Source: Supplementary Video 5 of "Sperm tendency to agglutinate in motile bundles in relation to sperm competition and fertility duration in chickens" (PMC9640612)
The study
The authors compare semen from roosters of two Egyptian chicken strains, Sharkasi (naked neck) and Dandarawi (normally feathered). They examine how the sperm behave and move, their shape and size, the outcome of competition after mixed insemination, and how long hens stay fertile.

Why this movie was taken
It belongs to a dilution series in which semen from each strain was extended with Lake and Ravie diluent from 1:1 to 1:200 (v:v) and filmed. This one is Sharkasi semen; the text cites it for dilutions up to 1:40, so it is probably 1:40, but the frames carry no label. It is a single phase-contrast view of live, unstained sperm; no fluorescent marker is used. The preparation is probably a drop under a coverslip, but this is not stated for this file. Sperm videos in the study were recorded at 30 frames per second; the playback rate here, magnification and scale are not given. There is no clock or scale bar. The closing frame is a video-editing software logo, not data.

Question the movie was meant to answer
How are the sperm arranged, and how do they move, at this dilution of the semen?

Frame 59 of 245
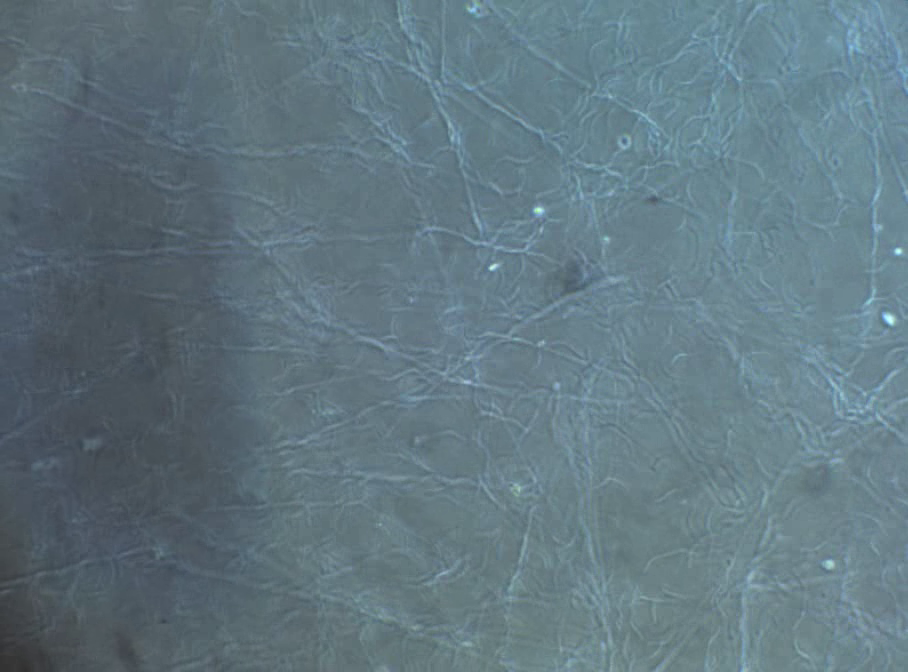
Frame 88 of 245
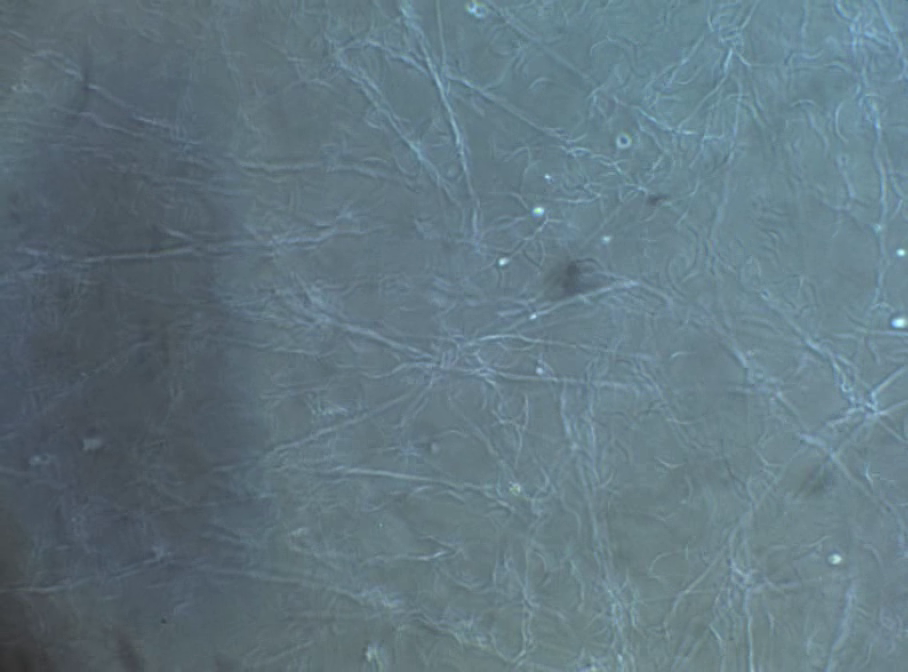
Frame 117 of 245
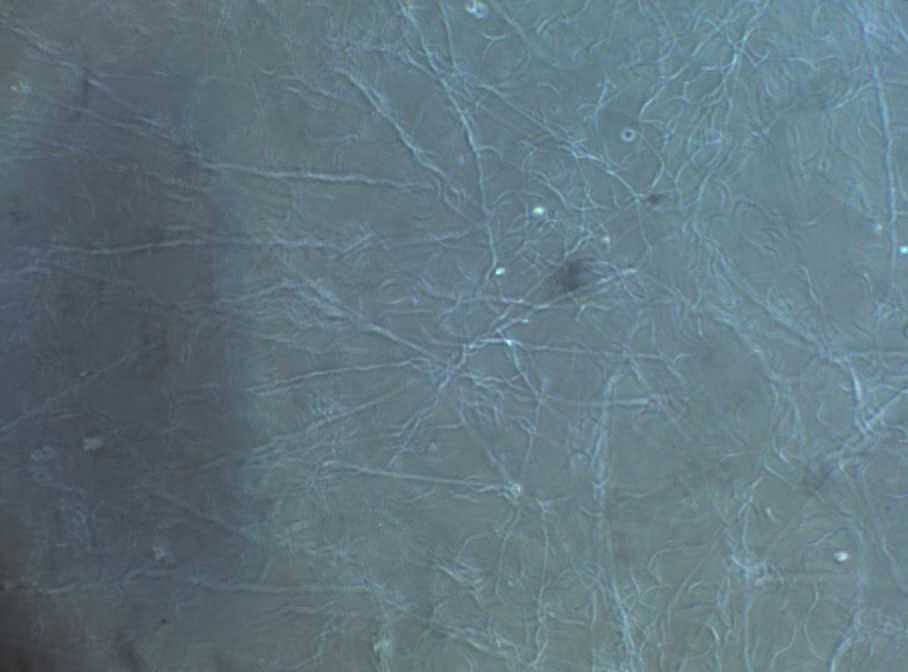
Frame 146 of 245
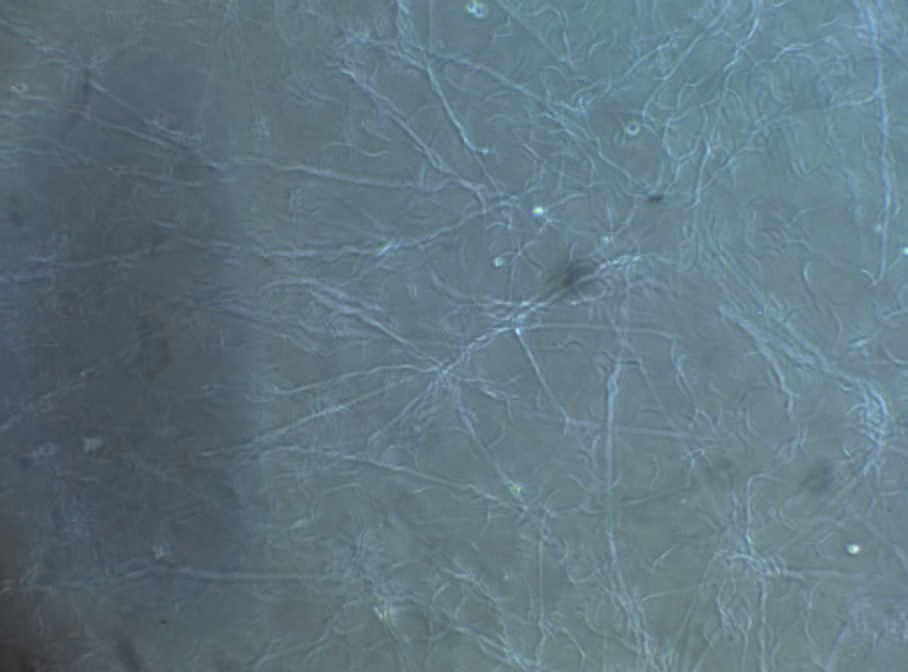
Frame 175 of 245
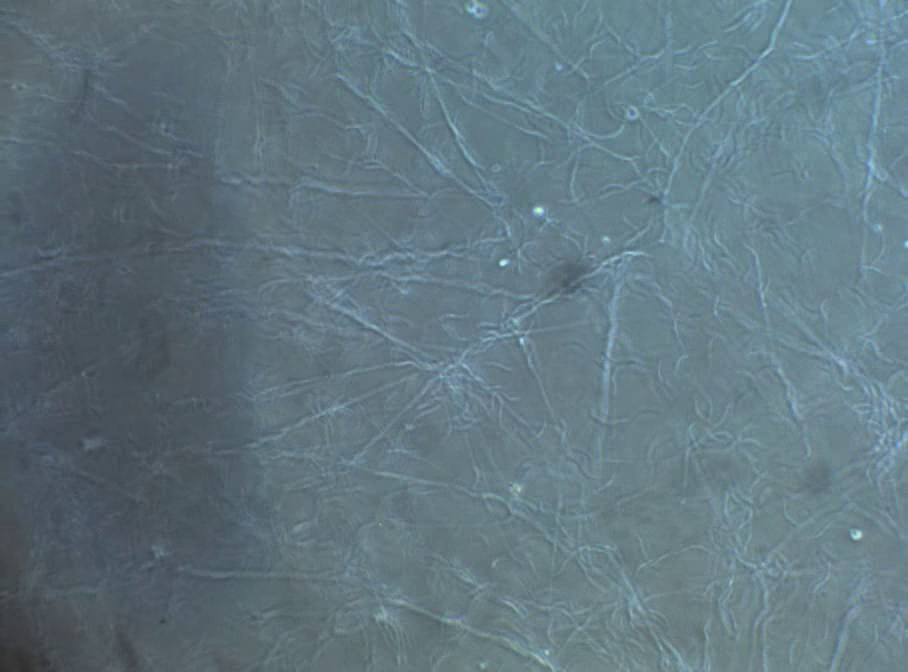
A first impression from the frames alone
Sperm strands organise into aster-like foci with fairly straight radiating arms. Seen: the central crossing goes from a V and X to a many-armed radial hub (clear around frames 100-193) that stays in nearly the same place. A second star forms independently at the lower right (clearest around frames 117-160). Two foci in one field suggest a recurring form of organisation. Inference: motile bundles may sort into asters, as filaments driven by motors do in other active systems, with adhesion or tail wrapping holding the centre. If heads or tails consistently point inward, a focus would be polar; if headings are mixed, it would be a tangle under tension. Bundles joining into a net are known in this strain, but the polarity of such foci is not addressed by the background. Chance overlap at different depths remains possible.

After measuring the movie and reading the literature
Sperm threads meet at one starlike knot
In one film of diluted rooster semen, threads made of many sperm meet at one lasting star-shaped spot, but nothing shows that the sperm in its arms move or point consistently toward the centre.

The tests that the aster idea needs mostly failed or could not be run. Head direction cannot be seen, the field cannot be replicated, contact at the centre is not shown, and no shared motion along the arms was found. What remains is one lasting star-shaped junction in one movie.

Sharkasi rooster sperm line up into long threads that the paper says join into a net at this dilution. Counting radially aligned arms in twelve sectors around every point, the central hub has the highest time-mean value in the field, 4.0 against a mean of 0.72 and 2.4 for the next site, and exceeds the field's 95th percentile in 13 of 13 frames. Only 5 of those frames exceed the largest value from random line pieces, so persistence is the evidence. Growth from a crossing to a star is seen by eye but hardly in the count. The second, lower-right star passes in 3 of 13 frames and wanders; it is not confirmed. Drift and repeated frames are excluded.

One strand with a bright particle swings onto the hub's north-east arm and bends it into a Y. Arm and node then move together at 50 and 60 px from the hub (r = 0.88, above all 149 random sites). On frame-to-frame changes only the 60 px position clearly stands out. At 40 and 25 px the link is no better than some random sites. This shows one junction on one arm, not that the arms touch or pull at the centre.

If sperm were sorted with motion in or out, texture should move one way along most arms. It showed no shift in 6 of 8 arms, inward in 1 and outward in 1. Injected motion as strong as the real texture was recovered in 6-7 of 8 arms, weaker motion was not, so only strong shared motion is excluded. One of three windows was slightly outside the control range.

None of five other movies shows an equal star: 2.7, 1.8 and 2.2 in the three measured, two judged by eye. With one field each, this cannot show an effect of dilution or strain.

The sister paper PMC9338266 already describes bundles sticking to each other and to static objects and making nets, and Figure 3E of the source displays a radiating aggregate in a Dandarawi smear. An ordinary sticky network junction is the best reading, about 70%, with adhesion and tension inferred; chance crossing is about 20%. New is only a count and one capture event.

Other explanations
1. Chance crossing of strands at the hub, perhaps at different depths, about 20%. For: single-frame counts near the null, and no measured contact at the centre. Against: above the field's 95th percentile in 13 of 13 frames at one place. For the lower-right star, chance or a transient tangle is the more likely reading, about 60%.
2. Motility-sorted polar aster, about 5%. For: radial form, lasting place. Against: frames 100-150, best radial shift is 0 in 6 of 8 arms, inward in 1, outward in 1. Positive control: an injected 1 px/frame motion as strong as the real texture was recovered in 6 of 8 arms inward and 7 of 8 outward; at twice that strength in 8 of 8 both ways. At half strength recovery was poor (2 of 8 and 3 of 8), so weak or slow flow is not excluded. One window (mean asymmetry +0.21) lies just outside the control points (-0.31 to +0.16); the others, +0.08 and -0.10, lie inside. Beating waves cannot be told from swimming.
3. Pinning by debris or a surface spot, a form of the best explanation, about 30% within it. For: bundles are reported to stick to static objects; Video 1 has stuck clumps. Against: no distinct static spot at the hub in the frame 1-60 mean.
4. Drift, splice or focus artefact, under 2%; focus was not varied, so depth cannot be tested.

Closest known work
Nearest opened: PMC9338266 (searched passages). Same strain and group: bundles stick to walls, static objects and each other, catch shorter bundles and make a net (its Figure 2C,D by caption, picture not seen). What is left as new: a count showing one junction with about 5-7 arms kept for about 180 frames, and one strand-capture event. No new mechanism.
PMC9640612 (source, opened): network stated, radial smear shown in Figure 3E; no junction measured in the passages read.
PMC7463926 (opened, passages): head-to-head agglutination, mentions sperm rosettes; single cells, not meeting bundles.
PMC10523214 (opened, passages): entangled living worms; an analogue only.
PMC3253673 and PMC9591104 (search openings only): filament-motor asters; bull sperm bundles.

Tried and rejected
- Mean radial-alignment score: not specific. Other places here and in Videos 6 and 8 scored as high, because splayed ends of single bundles score well; replaced by the sector arm count.
- My first reading that load is carried toward a held centre: withdrawn. With 149 random sites as controls, only the 50-60 px positions stand out, not 40 or 25 px.
- Radial motion: no shared direction; the method finds strong injected motion but not weak.
- Particle B track jumps to particle A by frame 144; particle A before about frame 90 is unreliable.
- Random-line null uses about 20 px pieces, so it breaks long bundles and does not test persistence.

